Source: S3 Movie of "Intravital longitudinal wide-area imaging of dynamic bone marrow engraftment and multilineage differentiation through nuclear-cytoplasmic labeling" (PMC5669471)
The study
The authors transplant bone marrow cells into irradiated mice and repeatedly image the skull (calvarial) bone marrow of the living, anaesthetised recipients over the following days, to see how donor cells behave. c-kit+ donor cells come from H2B-GFP/β-actin-DsRed double-transgenic mice and are injected intravenously into wild-type C57BL/6 recipients after sub-lethal irradiation (6 Gy).

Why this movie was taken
It is a small, magnified field from multi-position time-lapse confocal imaging done 3 days after transplantation, used to follow individual donor cells and their nuclei. Green is H2B-GFP (donor nuclei, chromatin); red is β-actin-DsRed (donor cytoplasm and nucleus); blue, by the colour code of the paper's mosaic images, is blood vessel endothelium labelled with injected anti-CD31 Alexa Fluor 647. Single panel. Frames are 6 min apart; the printed clock (hour:minute) runs from 00:00 to 01:54. Scale bar 10 µm.

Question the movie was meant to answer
What do individual transplanted cells, and their nuclei, do in the recipient's marrow over about two hours?

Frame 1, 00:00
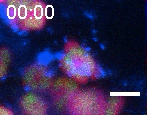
Donor blood-forming cells are rebuilding marrow that irradiation has emptied. Normally, c-kit+ stem and progenitor cells leave the blood across the thin sinusoidal endothelium, lodge among stromal and vascular cells that supply signals such as SCF and CXCL12, and then divide, differentiate or move on. Sub-lethal irradiation kills many host blood cells and, from other work, also damages sinusoids, so grafted cells enter a space with little competition. Here H2B-GFP reports each donor cell's chromatin and DsRed its cell body, so the movie can test whether single cells migrate, divide, die or stay put.

Three days after transplantation, several donor cells already sit close together, perhaps as a small clone, though separately arrived cells could also gather this way. The central cell, roughly 11 by 14 µm, carries H2B-GFP over much of its body, while DsRed-rich, chromatin-poor cytoplasm bulges from one end and lines the opposite side. That polarity hints at motility, but one frame cannot show it. Its chromatin shows no clear metaphase plate or separated sets. CD31 is patchy around the cells and overlaps the central one, which could mean endothelium within the same optical section, CD31 on the donor cell itself, or antibody it has taken up.

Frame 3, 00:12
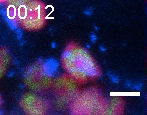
The central donor cell stays anchored but keeps remodelling its cortex: over 12 minutes its body shifts by less than about a micrometre, while its DsRed-rich cap narrows and its opposite end tapers outward. Actin-driven probing of its surroundings would probably look like this, without net migration. H2B-GFP stays strongest around a chromatin-poor, DsRed-containing centre. This could be an indented or ring-shaped nucleus, as in many mouse myeloid precursors (PMC3478162), a large nucleolus or an early mitotic chromosome ring. A neighbouring donor cell shows a similar, dimmer ring, which together with the lack of sharp condensation favours an ordinary interphase shape.

The CD31-channel bodies are more dynamic. A 5 µm one, at first linked to the central cell by a short bridge, loses that link and moves about 3 µm to the neighbouring donor cell, while a patch remains on the central cell's flank. I would therefore revise my endothelial reading: at least this body is probably part of a mobile host cell, perhaps a phagocyte carrying antibody. The other donor cells largely hold position, so the tissue itself has not drifted.

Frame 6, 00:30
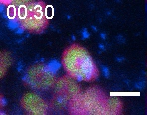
The central donor cell pulls in its protrusion rather than using it to travel. Its DsRed-rich cap swells into a distinct blunt knob that is still there at 00:24, then collapses within six minutes into a thin rim as the body rounds up. Cortical actomyosin contraction could do this, letting a cell probe its surroundings while adhesion holds it in place; the opposite end, notched against the cells below, stays attached or wedged.

The chromatin-poor centre persists and narrows by 00:30, while H2B-GFP remains granular and spread around it. Eighteen more minutes without compaction or alignment weaken the mitotic-ring reading and favour an indented or ring-shaped interphase nucleus, or a nucleolus. The late rounding alone does not establish entry into mitosis.

CD31-channel signal leaves the cell's upper flank and gathers along its lower side, while the large body stays beside the neighbouring donor cell and small fragments outside rearrange. This looks more like mobile membrane or internalised antibody than a fixed vessel wall.

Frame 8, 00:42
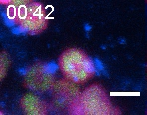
The central donor cell withdraws its tapered lower end and becomes almost spherical, about 11 µm across at 00:36, with no net travel beyond a micrometre or two. Cortical contraction and looser adhesion would do this, and mitotic cells round up too, so division is not excluded. Its H2B-GFP ring, present since the start, contracts and brightens at 00:36, from about 11 by 9 µm to 9 by 8 µm, around its DsRed-containing centre. By 00:42 it has relaxed and dimmed and looks uneven, with a partly separate lobe near the lower edge. A prometaphase chromosome ring could look similar, but the chromatin stays thick and granular, the compaction lasts one frame, and a neighbouring donor cell keeps the same kind of ring without rounding. I still favour a flexible ring-shaped or indented nucleus turning or deforming, squeezed perhaps as the cell rounds.

A CD31-channel body presses against the cell's flank at 00:36 and is distinguishable beside it at 00:42, while signal remains on the donor cell. This contact would fit a mobile host cell or a transferred label, but cannot show engulfment.

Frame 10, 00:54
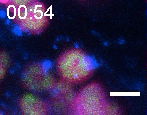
The central donor cell stays in place and makes closer contact with the CD31-labelled body on its flank. The gap seen at 00:42 is gone by 00:48, and by 00:54 the labelled material forms a compact cap overlapping the donor cell's edge, while the cell broadens slightly toward it. This would fit adhesion between a donor cell and a mobile host cell, or clustering of labelled membrane on the donor cell itself; overlap in one optical section cannot prove uptake.

Its H2B-GFP spreads more evenly around a DsRed-containing centre that narrows again, with no condensation or alignment. A chromatin ring that keeps its area and central gap without mitotic progress, like the one in the neighbouring donor cell, favours a deforming interphase nucleus over prometaphase.

The other large CD31 body draws nearly 2 µm away from the central cell and keeps shrinking in the section, to less than half the area it had at 00:12, as if it were being broken up or slipping to another depth. Above the central cell, one spot gives way to several puncta, and an arc of puncta then appears nearer it. These could be antibody-filled vesicles in a moving, otherwise unlabelled host cell, although six-minute gaps leave their identity uncertain.

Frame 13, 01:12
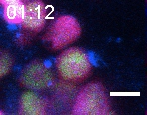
Migration and anchorage coexist in this marrow. A very bright donor cell, strong in DsRed and H2B-GFP, creeps in beside the upper donor cell: its DsRed-rich tip shows at 01:00 and it fills that flank by 01:12. The paper's wider view shows it elongating, its front advancing about 7 µm in 18 minutes, a crawling pace near 0.4 µm/min. Another DsRed-rich cell, about 12 µm long, lies at 01:12 alone in the previously empty space above the central cell. Its taper toward the upper cluster would fit crawling at 2 µm/min or more, but arrival from another depth, or in flowing blood, fits as well. It shows little H2B-GFP, so its nucleus may lie outside the section or it may express the reporter weakly.

The central cell stays anchored and round, but its chromatin ring, still open at 01:00, has filled in by 01:06 and stays filled. The neighbouring donor nucleus keeps its ring, so a general focus shift is unlikely. The central nucleus may be turning, or chromosomes may be regrouping in early mitosis.

The CD31-labelled cap fragments outside the flank by 01:06, then forms a body mostly outside the cell as the overlap fades. This favours reversible contact with a separate labelled body over uptake. The puncta above vanish as the newcomer arrives, perhaps displaced.

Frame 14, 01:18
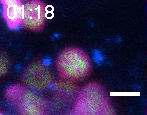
The visiting donor cell has left this patch of marrow as abruptly as it arrived: the DsRed-rich body is gone by 01:18, leaving no donor-derived fragments. Its neighbours stay in focus, so it probably moved to another depth or was carried off in blood; crawling out of the field would need about 3 µm/min or more. Death without debris is less likely. The very bright cell behaves differently: it stays pressed along the upper donor cell and extends a little further. CD31-labelled puncta occupy the vacated space again, though they may be different puncta.

The central cell ignores this traffic, remaining round and about 11 µm wide. Its chromatin is still filled in and now covers less area, from about 66 to 56 µm², while H2B-GFP brightens along one side beneath a thicker DsRed rim. No edge-on plate spans the cell, but a round cell with gathering chromatin fits prometaphase or a tilted plate at least as well as a turning interphase nucleus. The CD31 body now sits clear of its flank, further supporting reversible contact.

Below, a DsRed-rich, chromatin-poor lobe about 7 µm long appears beside an H2B-GFP-positive donor cell, either its new protrusion or another cell entering the section. It could even be the same visitor, which would have to travel at over 4 µm/min.

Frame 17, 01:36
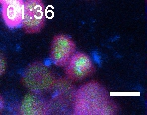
The central donor cell divides, showing that a transplanted cell is proliferating inside the marrow rather than merely lodging there. By 01:24 anaphase has split its H2B-GFP chromatin into two sets about 7 µm apart. By 01:30 an actomyosin ring has presumably pinched the waist between them, while the chromatin packs into two dense, parallel bars about 8 µm apart. By 01:36 two similar-sized daughters, each about 8 µm across, sit side by side, their chromatin loosening into lobes as interphase nuclei probably re-form. They still touch, and abscission cannot be resolved.

The division dates the earlier changes. The chromatin that filled in at 01:06 and gathered by 01:18 was probably in prometaphase or a plate seen face-on or tilted. The ring before that need not have been mitotic, since the undivided neighbour has kept the same ring. Two other donor cells in the paper's wider field take roughly 18–30 minutes from visible condensation to anaphase, which would place mitotic entry here near 01:00, although the rounding began earlier, at 00:36.

A small CD31-channel spot lies against only the lower daughter's chromatin, perhaps internalised label inherited unequally. Equal size does not tell us whether the daughters share a fate. The very bright cell stays beside the upper donor cell.

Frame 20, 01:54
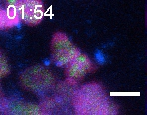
The two daughters are leaving mitosis and respreading as interphase cells, so one engrafted cell has become two living neighbours. Their H2B-GFP changes from dense lobes at 01:36 to broader, dimmer, granular nuclei by 01:54, which fits chromatin decondensing inside re-forming nuclear envelopes, although other donor cells also dim at the end, so a small focus shift probably adds to it. The lower daughter keeps a compact bright patch, so it may be unfolding its chromatin more slowly.

As mitotic rounding relaxes, actin and adhesion probably rebuild polarity. From 01:48 the upper daughter pushes a chromatin-poor, DsRed-rich cap about 3 µm long away from its sister, and by 01:54 the lower one has tapered outward. Yet neither migrates off: they flatten against each other along a broad boundary, and abscission remains unresolved. Local clones could build up this way. The very bright cell, by contrast, draws back from the upper donor cell after 01:36, so it was visiting rather than settling.

A CD31-labelled fragment stretches off the body beside the neighbouring cell at 01:42 and lies at the upper daughter's edge by 01:48, so that label came from outside rather than from the mother. The lower daughter's spot shifts and becomes diffuse, leaving unequal inheritance open.

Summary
Donor c-kit+ cells are refilling irradiated marrow, and here one divides where it sits. From 00:00 to 00:30 the central cell held its place while reshaping, extending a DsRed-rich cap and then withdrawing it. It rounded by 00:36. Its H2B-GFP formed a ring around a DsRed-containing centre from 00:00 to 01:00; an undivided neighbour kept the same ring throughout, so this was probably an interphase nuclear shape. The ring filled in at 01:06 and the chromatin gathered by 01:18, probably early mitosis with the plate face-on or tilted. By 01:24 the chromatin had split into two sets, which were compact parallel bars at 01:30, and by 01:36 two similar daughters lay side by side. By 01:54 their chromatin had mostly loosened and their bodies had respread, still touching. Most neighbouring donor cells stayed put, but a very bright donor cell crept in beside the upper cell from 01:00 and drew back after 01:36, and a DsRed-rich cell appeared at 01:12 only. CD31-channel bodies moved among the cells, touching and leaving them, so they do not behave like a fixed vessel wall.

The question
Within two hours, a transplanted cell can stay in its patch of marrow, remodel its shape, round up and divide into two living daughters that remain neighbours. The movie shows this clearly for one cell: chromatin separation at 01:24–01:30, two daughters at 01:36 and their respreading by 01:54. It also shows that donor cells differ, since most neighbours barely moved while one crept in over successive frames and another was seen for a single frame. The overall answer is therefore partial. One division gives no rate, mitotic entry is only estimated, abscission is unresolved, and neither stem-cell identity, daughter fate nor the role of the niche can be read from these markers.

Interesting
1. CD31-channel bodies moved several micrometres and pressed reversibly against donor cells (00:54 against 01:18), and the one beside the neighbouring cell shrank steadily, from about 22 µm² in section at 00:12 to under 2 µm² at 01:54, shedding a fragment near the end. They could be parts of host phagocytes carrying antibody, or mobile CD31-positive cells or fragments. Movement is certain; identity is not. Isotype-control antibody, a macrophage reporter and an endothelial reporter would separate these.

2. The cell rounded about 48 minutes before visible anaphase, yet its chromatin ring filled in only at 01:06, 18 minutes before. Two other donor divisions in the paper's movies take roughly 18–30 minutes from condensation to anaphase, so mitosis itself need not be prolonged; the cell may have rounded before mitotic entry, or a delay under irradiation or imaging stress remains possible with low confidence. Z-stacks every minute with a spindle or nuclear-envelope reporter, at varied laser doses and in non-irradiated recipients, would test it.

3. The daughters stayed in contact for at least 18 minutes, one with a compact chromatin patch at 01:54. Retained contact could seed local clones; the patch could mean slower decondensation, or just focus. Contact is clear, but its consequence is a guess. Multicolour donor cells followed for days, with midbody labelling, would test clonality and abscission.

